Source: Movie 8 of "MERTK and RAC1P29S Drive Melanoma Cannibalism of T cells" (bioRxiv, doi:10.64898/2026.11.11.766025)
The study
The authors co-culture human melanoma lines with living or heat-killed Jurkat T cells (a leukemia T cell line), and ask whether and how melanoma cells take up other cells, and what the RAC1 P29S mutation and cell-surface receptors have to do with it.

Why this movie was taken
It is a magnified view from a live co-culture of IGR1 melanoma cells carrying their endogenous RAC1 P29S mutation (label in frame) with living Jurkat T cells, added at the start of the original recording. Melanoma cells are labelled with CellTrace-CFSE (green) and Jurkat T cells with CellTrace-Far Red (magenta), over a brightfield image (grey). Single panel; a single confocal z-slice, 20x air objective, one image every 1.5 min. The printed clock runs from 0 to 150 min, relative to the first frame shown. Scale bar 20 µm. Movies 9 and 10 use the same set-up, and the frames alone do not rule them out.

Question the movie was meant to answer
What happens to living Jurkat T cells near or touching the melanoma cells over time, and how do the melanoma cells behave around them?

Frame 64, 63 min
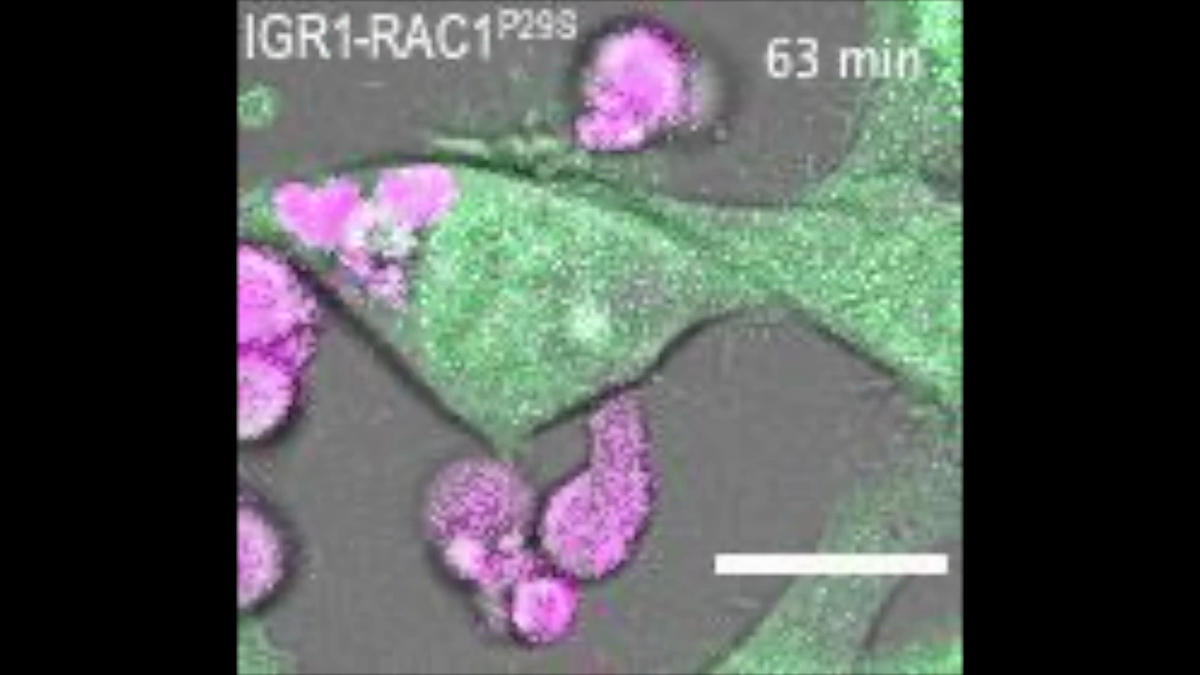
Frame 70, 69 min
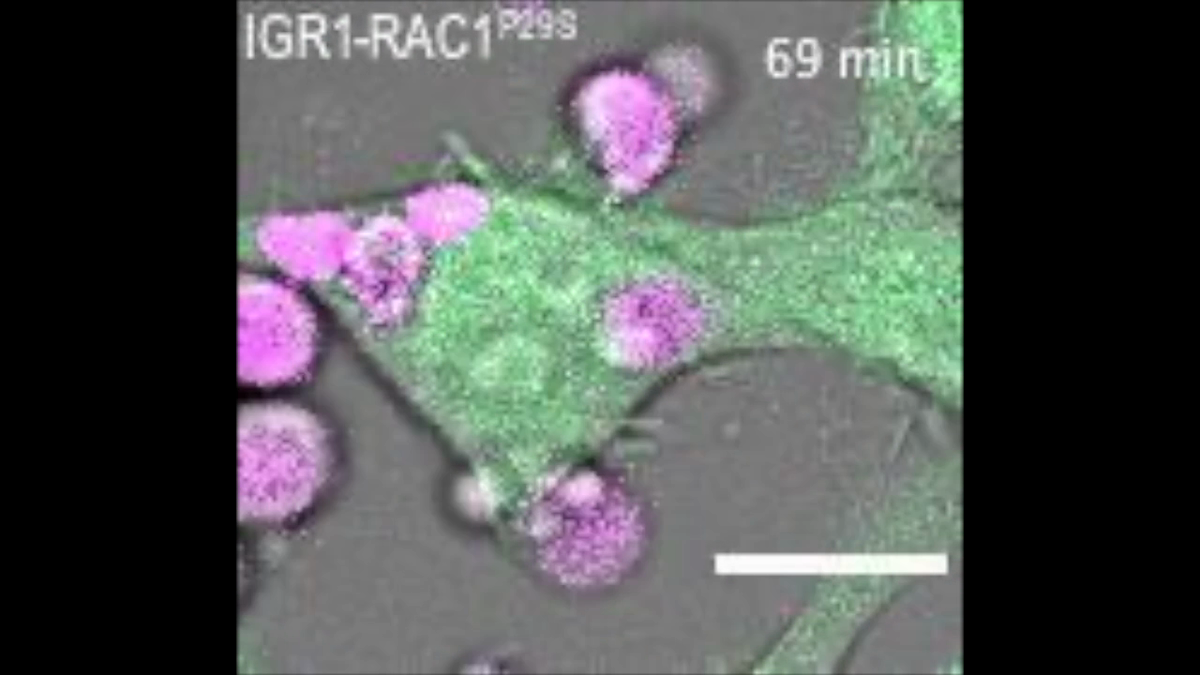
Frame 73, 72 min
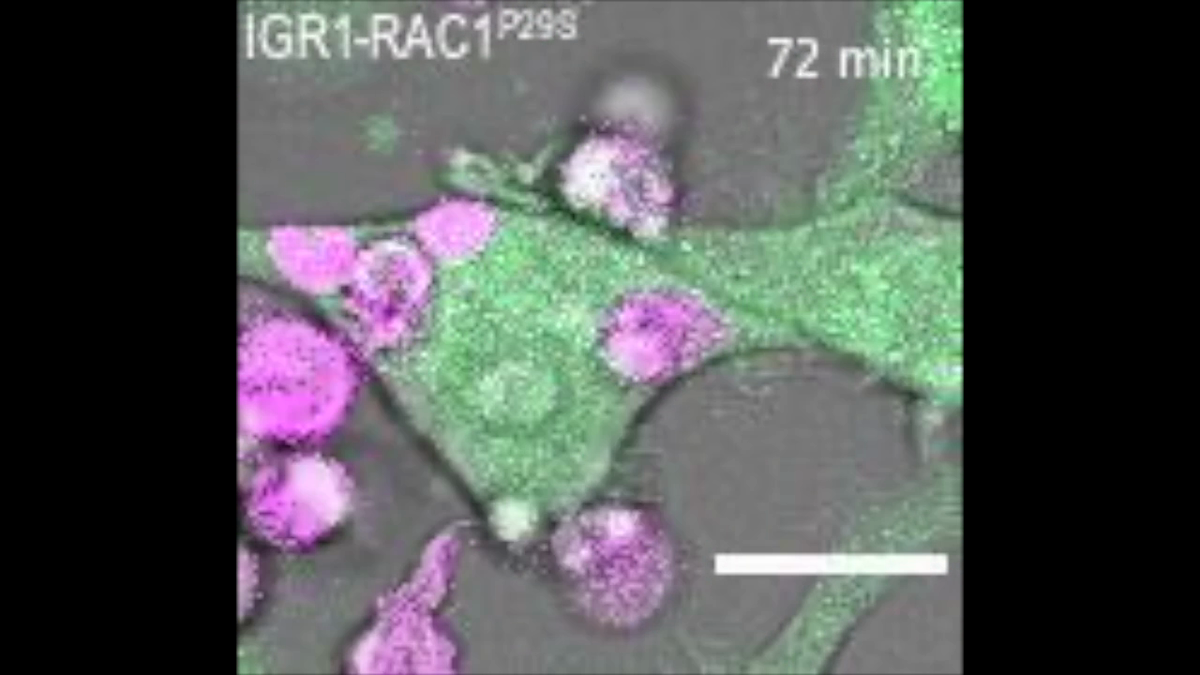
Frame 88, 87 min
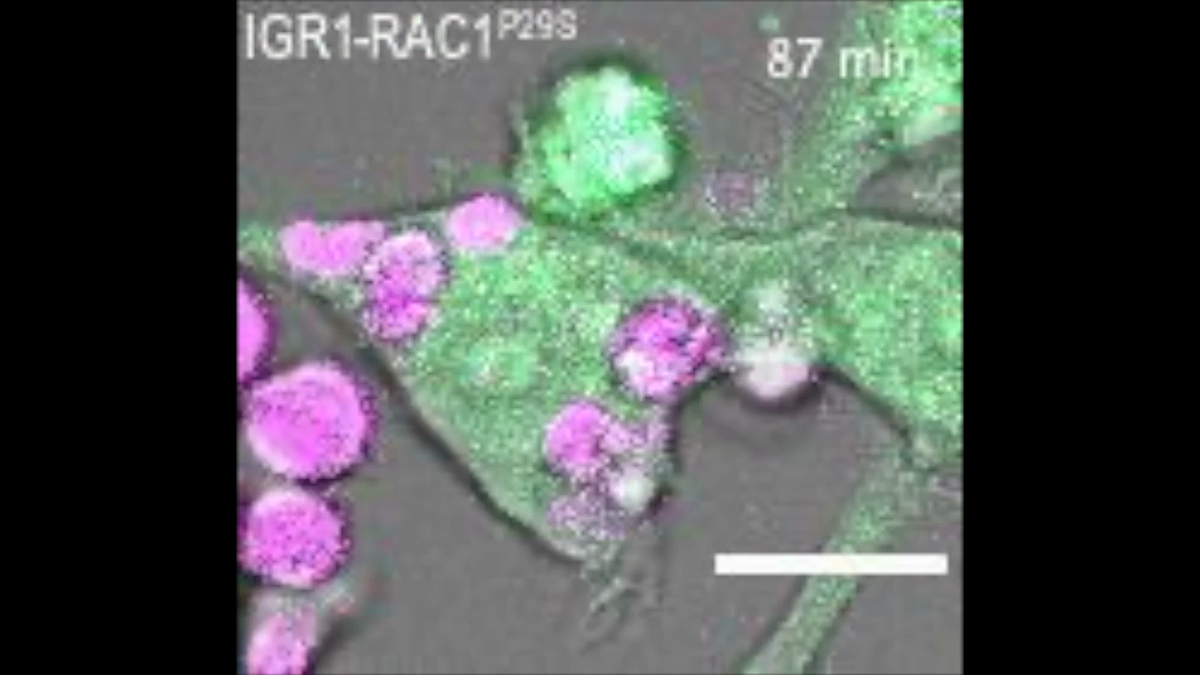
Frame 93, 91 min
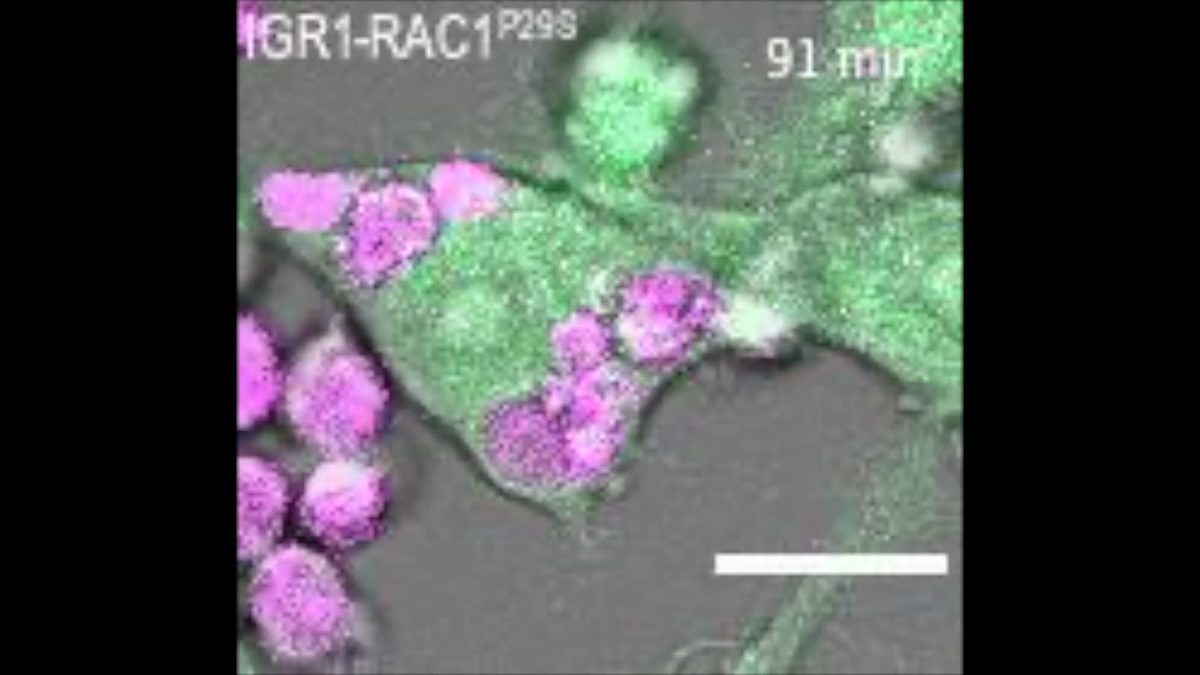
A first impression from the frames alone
A dying-looking T cell is held about 20 min, then taken in piece by piece. Seen: a smooth round T cell with dense lobes rests at the corner from about 63 min, swings away yet stays linked by a row of pale beads at 78-79 min, and returns. A compact body enters at 82-87 min and the remainder follows by 91 min, with several sizes of Far Red body inside. Known: smooth rounding with dense lobes resembles apoptotic blebbing. Inference: the melanoma cell may act as an efferocyte on fragments in a way that differs from the cup used on the first target. A late threshold signal such as exposed phosphatidylserine could explain the wait.

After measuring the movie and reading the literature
Melanoma cell swallows a dying T cell stepwise
In one tracked event, a T cell that already looked as if it was dying before it visibly touched the melanoma cell stayed tethered for about 18 minutes and then appeared inside lobe by lobe over 6 to 9 minutes, a kind of event the authors already describe from other recordings.

What cannot be settled comes first. There is no death reporter, z-stack or receptor block, so that the T cell is apoptotic, that it is fully enclosed, and why it waits are all untested. This is one event.

The sequence itself is there. At about 55-61 min a Jurkat cell made of a pale balloon and dense lobes comes in from below, clear of the melanoma cell. It touches the lower corner at 63-64 min and stays, one small lobe on the tip. At 78-79 min it swings away, joined by a row of pale beads. At 81-84 min a body of up to about 26 µm² appears within the green cytoplasm while the rest is outside (ring 0.58-0.62 against 0.00); the rest crosses at 87-90 min. The order held in 9 of 9 threshold pairs. The ring test is imperfect: the known first T cell dips to 0.18 as it enters, and T cells outside, merged in the mask with internal bodies, reach 0.34.

The reading has to narrow. The lobes preceded visible contact, so this event does not show the melanoma cell causing the death or cutting the pieces; lobes entering in turn is enough. The roughly 18 min hold is not special either: the smooth first T cell in the same movie reached the edge by 7-12 min and was inside by 24-25 min (a check and the opening frames). A late phosphatidylserine signal therefore has no support here, although it is not excluded.

Stepwise entry repeats in 2 of 5 other movies opened, one clear event each: Movie 10 and Movie 9. Counter-cases exist. A lumpy T cell at the upper edge of this cell from 43 to 84 min was not seen to enter, and a second lobed cell in Movie 10 is still at the edge at the end. Heat-killed targets in Movie 5 appear inside as single bodies in sampled frames. The wild-type movie was sampled too sparsely to serve as a negative.

The paper already reports the kind: blebbing T cells followed by engulfment of fragments (Movie 10, Fig S2B), attached pieces (Movie 9, Fig 2H), and a conclusion covering dying cells and apoptotic debris. I found no mention of this second event in Movie 8, but Fig S3 was not opened. T cell disassembly into blebs and envelop-or-draw-in clearance by macrophages are known.

What remains is a caution: at least this T cell arrived looking as if it was already dying, so contact history should be tracked before an event is called 'kill then eat'.

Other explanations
1. Fragments over or under the corner in z (about 15%). For: single slice, focus loss at frames 67 and 85-87, imperfect ring test. Against: CFSE displaced around in-focus cargo, cell edge outside it, cargo stays to the end.
2. The melanoma cell tears pieces off (trogocytosis; about 10%). For: beaded neck at frame 81. Against: lobes existed before contact and everything enters within about 9 min.
3. The melanoma cell killed it first (under 10% for visible contact in this movie). Lobed before contact; earlier contact outside the field is untested.
4. A late phosphatidylserine threshold explains the wait (about 10%). Untested; a similar delay for the smooth first T cell offers no support.
5. Display or duplicate-frame artefact (under 2%). Regular duplicates only; saturated pixels under 1.3% per channel in the 4 frames checked.

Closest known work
Nearest: the source preprint (10.64898/2026.11.11.766025; opened). Same cells, assay and phenomenon (Movies 9, 10). Left over here: a second, unremarked event in Movie 8 whose target was lobed before visible contact.
PMC4490561 (opened passages): apoptotic T cells form large blebs joined by apoptopodia, bodies about 5 µm; beaded strings in Jurkat cells only under blebbing and PANX1 inhibition. Resembles the lobes and first piece (about 5.7 µm equivalent diameter); no tumour-cell uptake.
PMC7262594 (opened passages): Drosophila macrophages envelop corpses with lamellipods or draw in small pieces with filopods. Known two-mode precedent, different phagocyte.
PMC10453162 (opened passages): melanoma lines engulf heat-killed melanoma cells in fixed samples; no timing or fragments. It cites Lugini et al. for UVB-apoptotic targets.
PMC9632905 (opened passages): senescent tumour cells engulf whole neighbours; no dying T cell.
PMC8325834 and PMC10789802: seen in search only, not opened.

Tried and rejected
Splice artefact: only regular duplicates. Overlay in z: not supported by CFSE displacement but not excluded; ring and co-motion tests are imperfect. Threshold choice: order kept in 9 of 9 pairs. Wild-type control (Movie 7): lobed T cells present, no clear uptake in sparse frames, not a measured absence. Distinct slow hold: not supported, the first target's delay is similar. Earlier lobed T cell at 33-48 min: slides to the right edge and out of focus; a Far Red body appears inside at 66 min and grows from 11 to about 59 µm² by 75 min. Probably the same cell, but the focus gap breaks the track, so it is not counted as a repeat.

